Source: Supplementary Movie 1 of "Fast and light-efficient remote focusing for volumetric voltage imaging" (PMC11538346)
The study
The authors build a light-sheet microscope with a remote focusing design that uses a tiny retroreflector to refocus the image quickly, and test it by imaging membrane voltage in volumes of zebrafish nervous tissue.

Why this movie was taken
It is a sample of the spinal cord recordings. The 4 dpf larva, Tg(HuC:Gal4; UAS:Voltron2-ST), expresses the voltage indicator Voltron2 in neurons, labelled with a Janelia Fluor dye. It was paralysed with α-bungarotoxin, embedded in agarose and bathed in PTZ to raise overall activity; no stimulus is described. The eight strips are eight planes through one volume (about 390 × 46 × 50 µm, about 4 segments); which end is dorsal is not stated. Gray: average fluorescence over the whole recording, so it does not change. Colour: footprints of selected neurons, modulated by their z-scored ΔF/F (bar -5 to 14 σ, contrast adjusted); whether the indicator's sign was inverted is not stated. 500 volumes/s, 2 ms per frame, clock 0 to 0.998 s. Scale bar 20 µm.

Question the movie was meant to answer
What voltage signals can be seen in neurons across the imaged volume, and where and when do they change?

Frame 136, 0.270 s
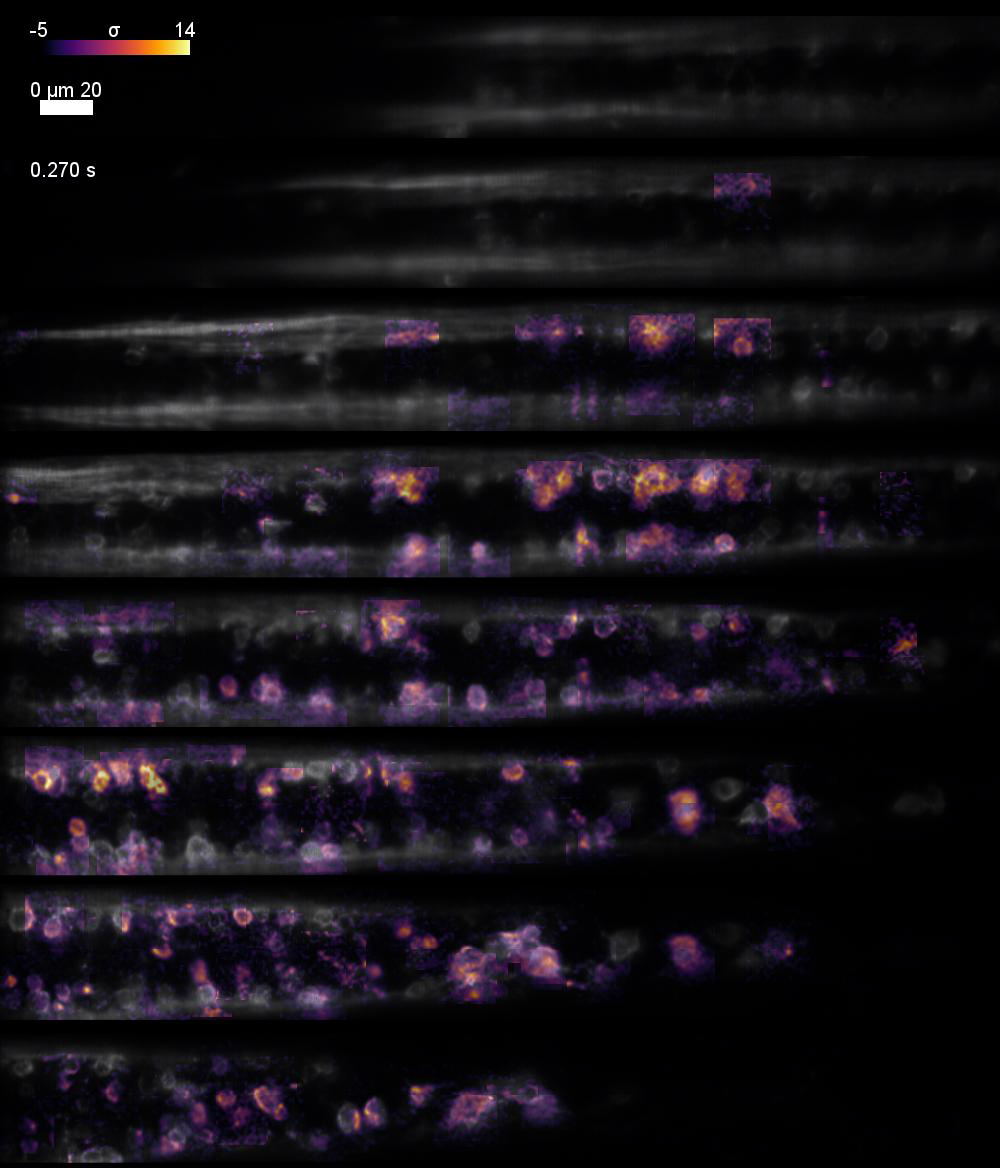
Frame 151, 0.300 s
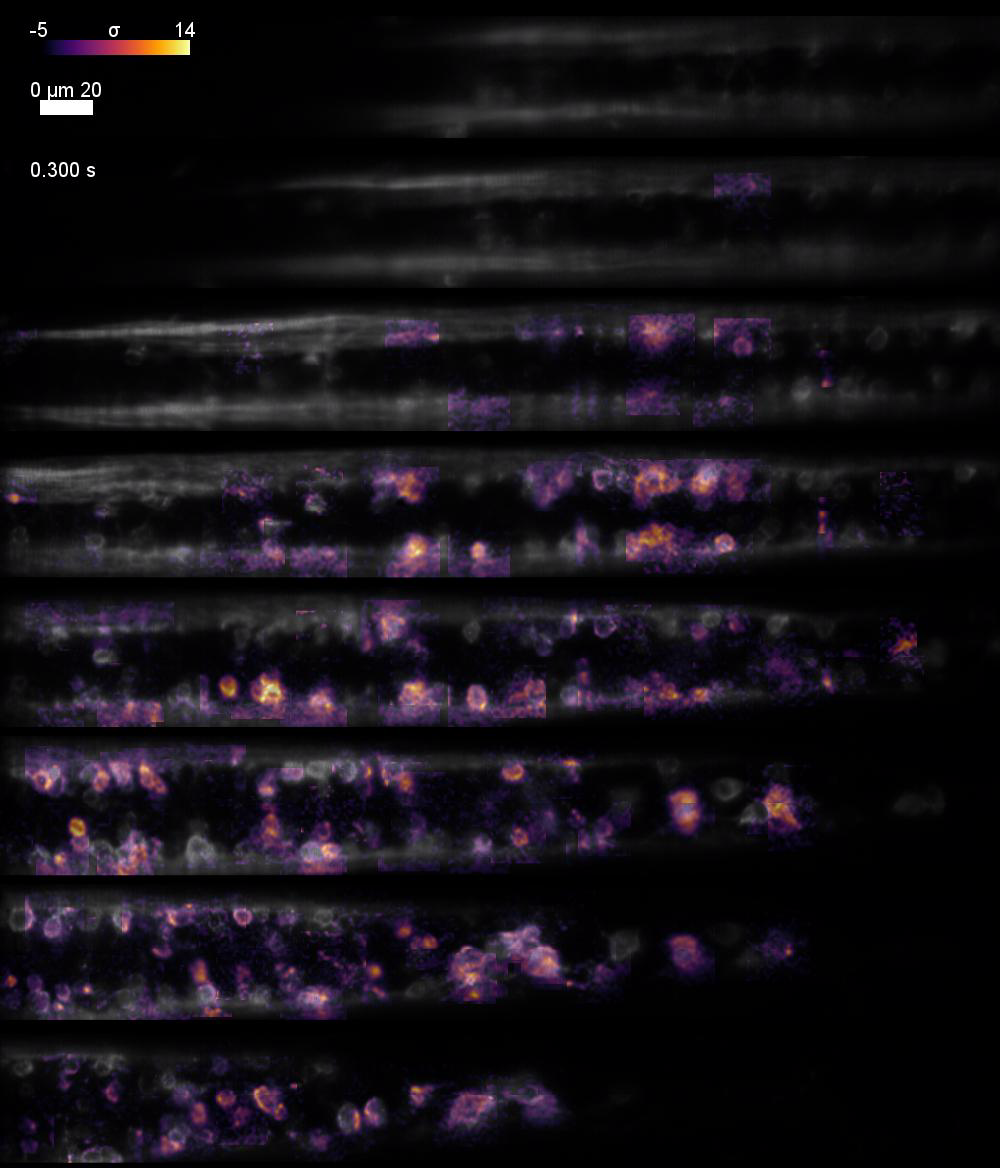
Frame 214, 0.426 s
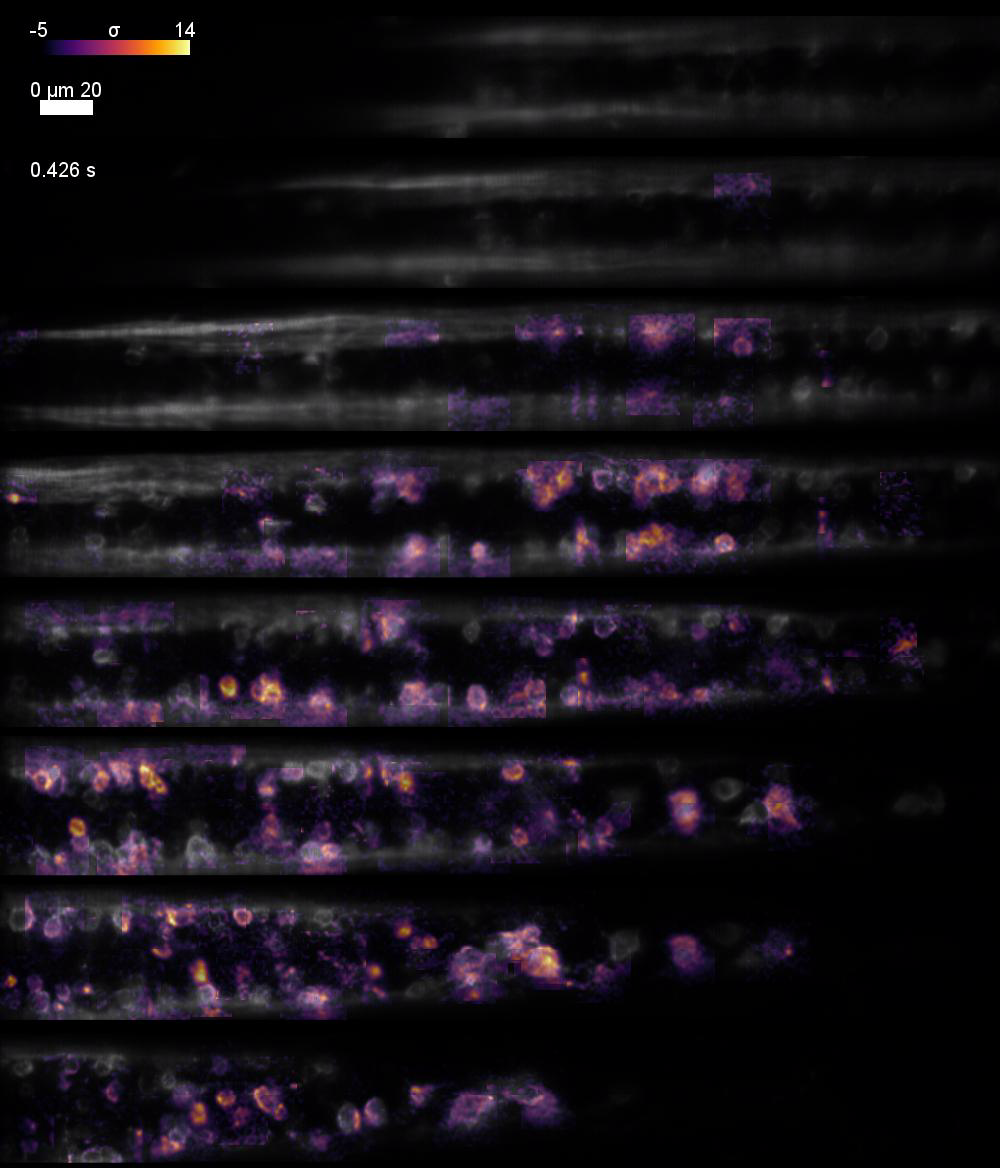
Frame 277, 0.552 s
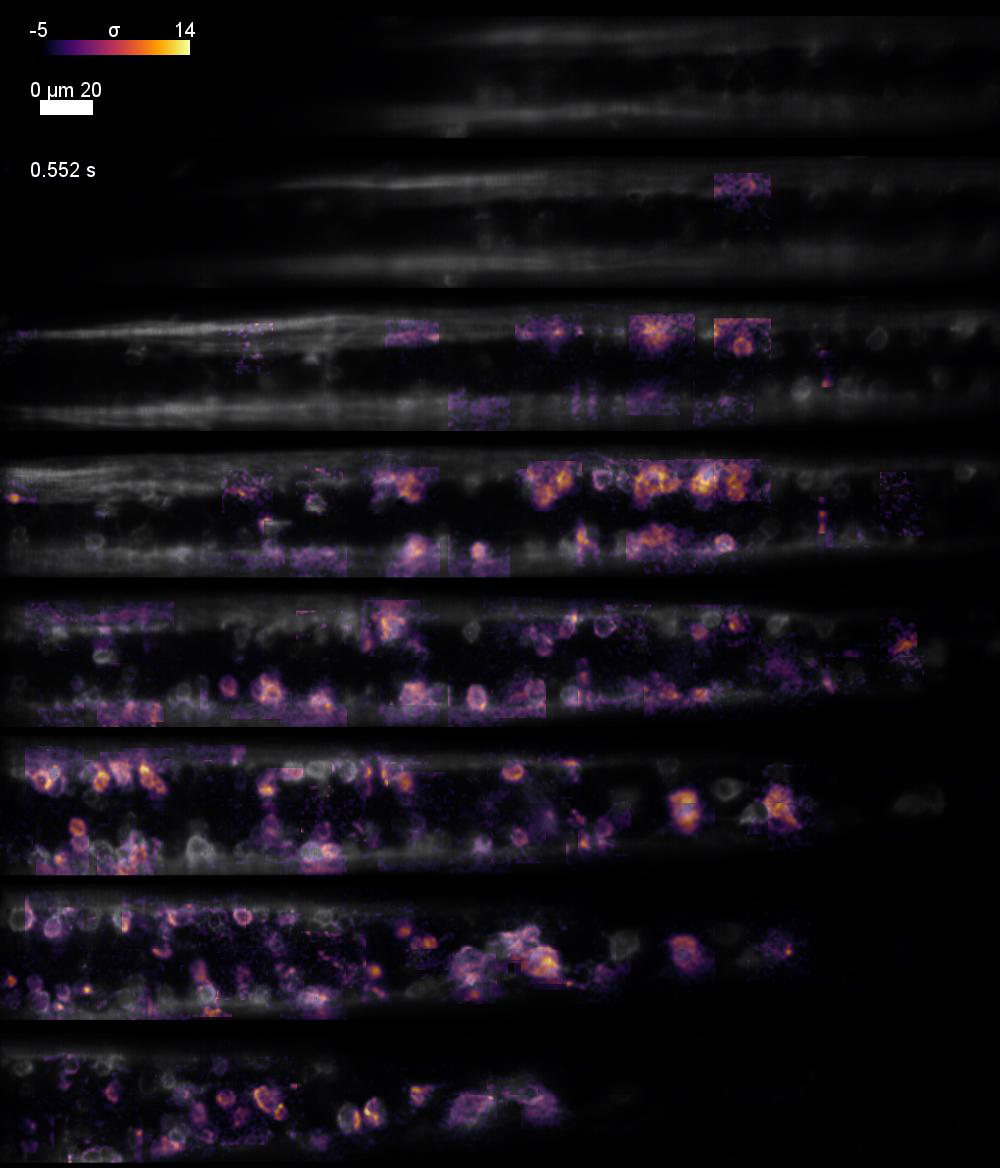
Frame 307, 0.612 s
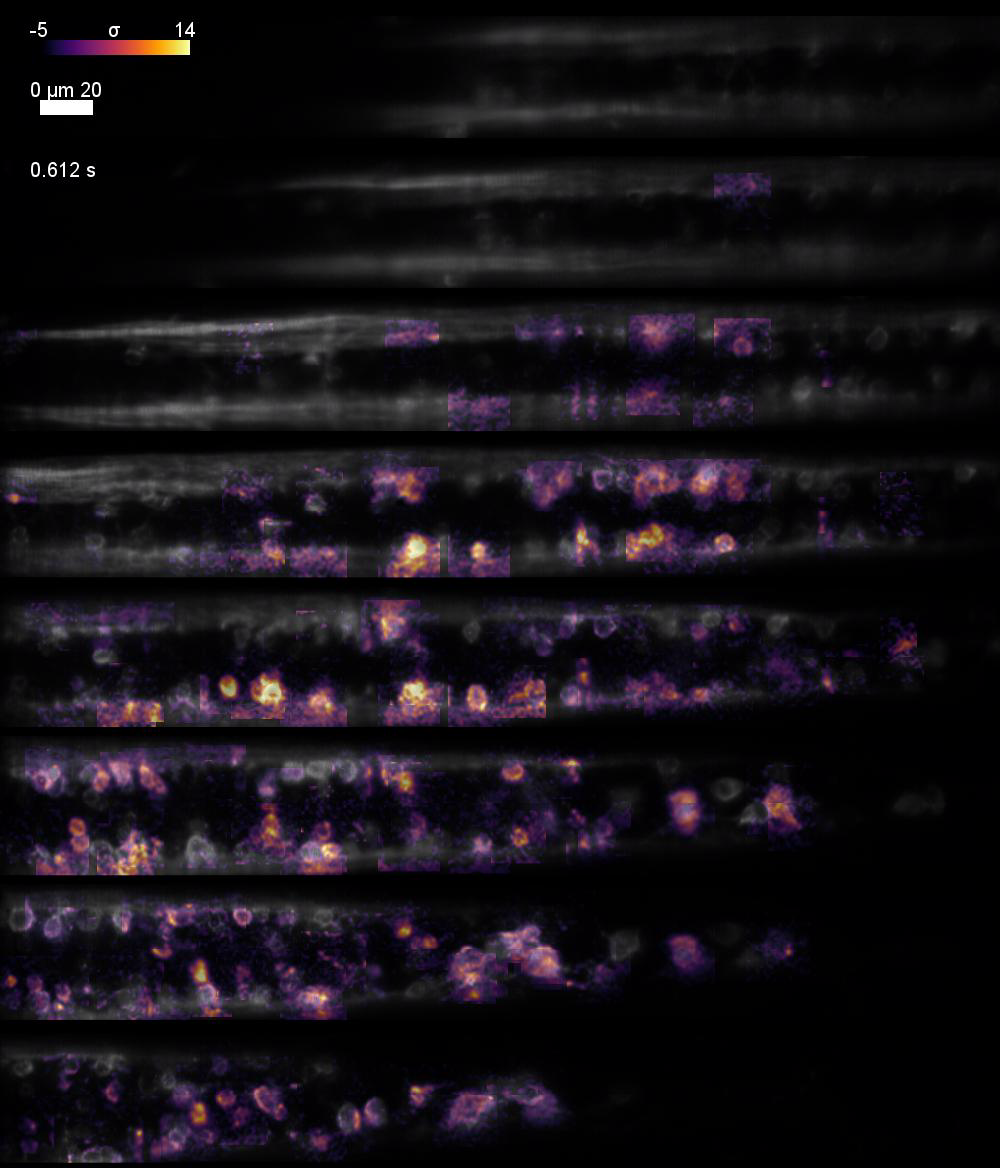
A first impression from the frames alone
One cell gives runs of brief peaks about 10 ms before its side peaks, and may keep going when the side fails to burst. Frames: brief peaks come at about 0.220-0.230, 0.290-0.296, 0.424-0.430, 0.490-0.500, from 0.582, 0.678-0.698 and 0.862-0.866 s, and the cell strengthens again at 0.994 s. It was nearly silent in the fast cycles after the first. In the sampled frames it also looks raised at about 0.570, 0.798 and 0.968 s, when no broad first-side burst follows at once. Inference: it could be a bursting neuron that initiates slow half-cycles, or a low-threshold follower. Continued bursts without a population burst would favour intrinsic rhythm or an upstream input. The peaks are probably spikes, but this is not proven.

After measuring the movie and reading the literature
A slow-swim spinal neuron that peaks early
In one paralysed zebrafish larva, one spinal neuron gave brief spike-like peaks in 2 of 5 fast swim-like cycles but in 9 of 9 clear slow cycles, usually peaking about 10 ms before the rest of its side, which resembles known "slow" swimming neurons.

What cannot be shown comes first. There was no perturbation, motor-nerve recording or cell marker, and this is one cell in one fish for one second. Cause and identity are therefore untested, and a difference in lead between slow and fast cycles is not established (p = 0.054-0.073).

The cell itself is real. It is a ring-shaped soma near the left end of plane 6. Its brief peaks stand 5-15 times above noise and stay within its own footprint in two planes. They look like spikes, but are not proven to be. Their 4 ms spacing is the shortest that 2 ms sampling can resolve.

Its firing changes with the rhythm. It gave spike-like peaks in 2 of 5 fast cycles (23-36 Hz) and in 9 of 9 clear slow cycles (10-19 Hz), including one the first reader missed. Against a strict slow-only rule, its largest peak was in the first, strong cycle. It is also not alone: another cell on the same side has a similar slow preference.

It usually peaks early. In 8 of 9 slow cycles it peaked at least 6 ms before its side, a count reached by 2.7% of time-shifted controls; the median lead alone did not beat them (0.35). Cross-correlation gives 10 ms, against nearby cells too, and 8-10 ms without spikes. Measured from onset, though, the median lead is only 2-6 ms, and just 2 of 8 cycles lead by more than 5 ms. It led the strongest burst by only 2 ms. Run size did not predict the side's rise. This fits early threshold crossing on shared drive better than initiation.

The idea that it continues when its side fails is not supported. A slow cell on that side peaked within 20 ms of 9 of 9 slow runs, and none of the three reported extra activations was there. What drops out is the large population burst.

The nearest known work describes slow V2a interneurons that fire below 35 Hz, rarely above, and before the centre of the motor burst; V1 inhibition silences slow-type cells in fast swimming. A slow motor neuron or other interneuron remains possible, and PTZ may distort the rhythm.

The source paper mentions rhythmic and spiking neurons but measures no timing relations. The cell seems absent from Fig. 3 and is an unlabelled row in Fig. S4. It is best treated as one more example of a known kind; the full 20 s recording could test the lead.

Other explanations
The first three concern role; the fourth concerns identity and can overlap with them.

1. Initiator of slow half-cycles. For: peaks first in 8 of 9 slow cycles. Against: onset clearly leads in only 2 of 8, run size predicts nothing, no lead at the strongest burst, another region leads by 6 ms. Untested without perturbation. About 10%.

2. Intrinsic burster or upstream input continuing when the side fails. For: runs continue while the large population bursts are absent. Against: the side does not fail; a slow ipsilateral cell peaks within 0-20 ms of each slow run from 226 ms (9 of 9), and 0 of 3 claimed extra activations are there. About 7%.

3. Irregular neuron weakly tied to the rhythm, made to look slow-preferring by a 1 s sample. For: only 5 fast and 9 slow cycles; time and speed are confounded. Against: alignment correlation was matched by 0 of 323 circular shifts. About 10%.

4. Slow motor neuron, slow V1 or commissural cell instead of V2a. For: slow types exist in V1 and motor neurons. Against V1: their spikes centre on the local motor burst, though no motor burst was recorded here. About 40% together.

5. Artefact (noise, neighbour bleed, scan timing, camera row offsets). Against: 5-15 SD peaks restricted to one footprint in two planes; scan timing error at most 2 ms. Camera row offsets existed but were corrected (Fig. S6). Along-cord delay: against, local lead still 10 ms. Below 3%.

6. PTZ-distorted rhythm: cannot be excluded; no drug-free recording.

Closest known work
NEAREST: PMC11407768 (opened; Agha et al. 2024). Same: neurons recruited at slow and not fast swim frequencies, spiking before the centre of the motor burst. Differs: identified V2a cells with ventral root recordings; here one unidentified soma imaged with its neighbours under PTZ. Left as new: only that this is seen against simultaneously imaged cells, in one cell.

PMC6531463 (opened; Kimura and Higashijima 2019): V1 neurons silence slow-type V2a and motor neurons in fast swims. Same drop-out; no population lead in the passages read.

PMC13016137 (opened; review of zebrafish voltage imaging): describes Bohm et al., constant-phase oscillating spinal neurons and rostrocaudal delay. Same method family; no slow-only early cell in the passages read. I did not open Bohm et al. itself.

PMC6744451 (opened): type I V2a for timing, type II for amplitude. PMC4183566 (opened): rostrocaudal delay and alternation in fictive swimming.

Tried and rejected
Noise: rejected, peaks 5-15 SD confined to the footprint. Saturation, repeated frames: none. Along-cord delay: local lead still 10 ms. Spike shape alone: lead 8-10 ms after spikes are clipped or filtered. Chance alignment: 0 of 323 shifts matched the correlation, but the shift test on median lead alone gave 0.35 and the count test 0.027. Dependence on one cycle: no, 8-12 ms with any cycle dropped. Speed-dependent lead: not significant. Run size predicting the next rise: no. Extra activity at 0.570, 0.798, 0.968 s: 0 of 3. Uniqueness of slow preference: rejected, another plane-5 cell shows it. Matching to Fig. 3c by eye: failed.

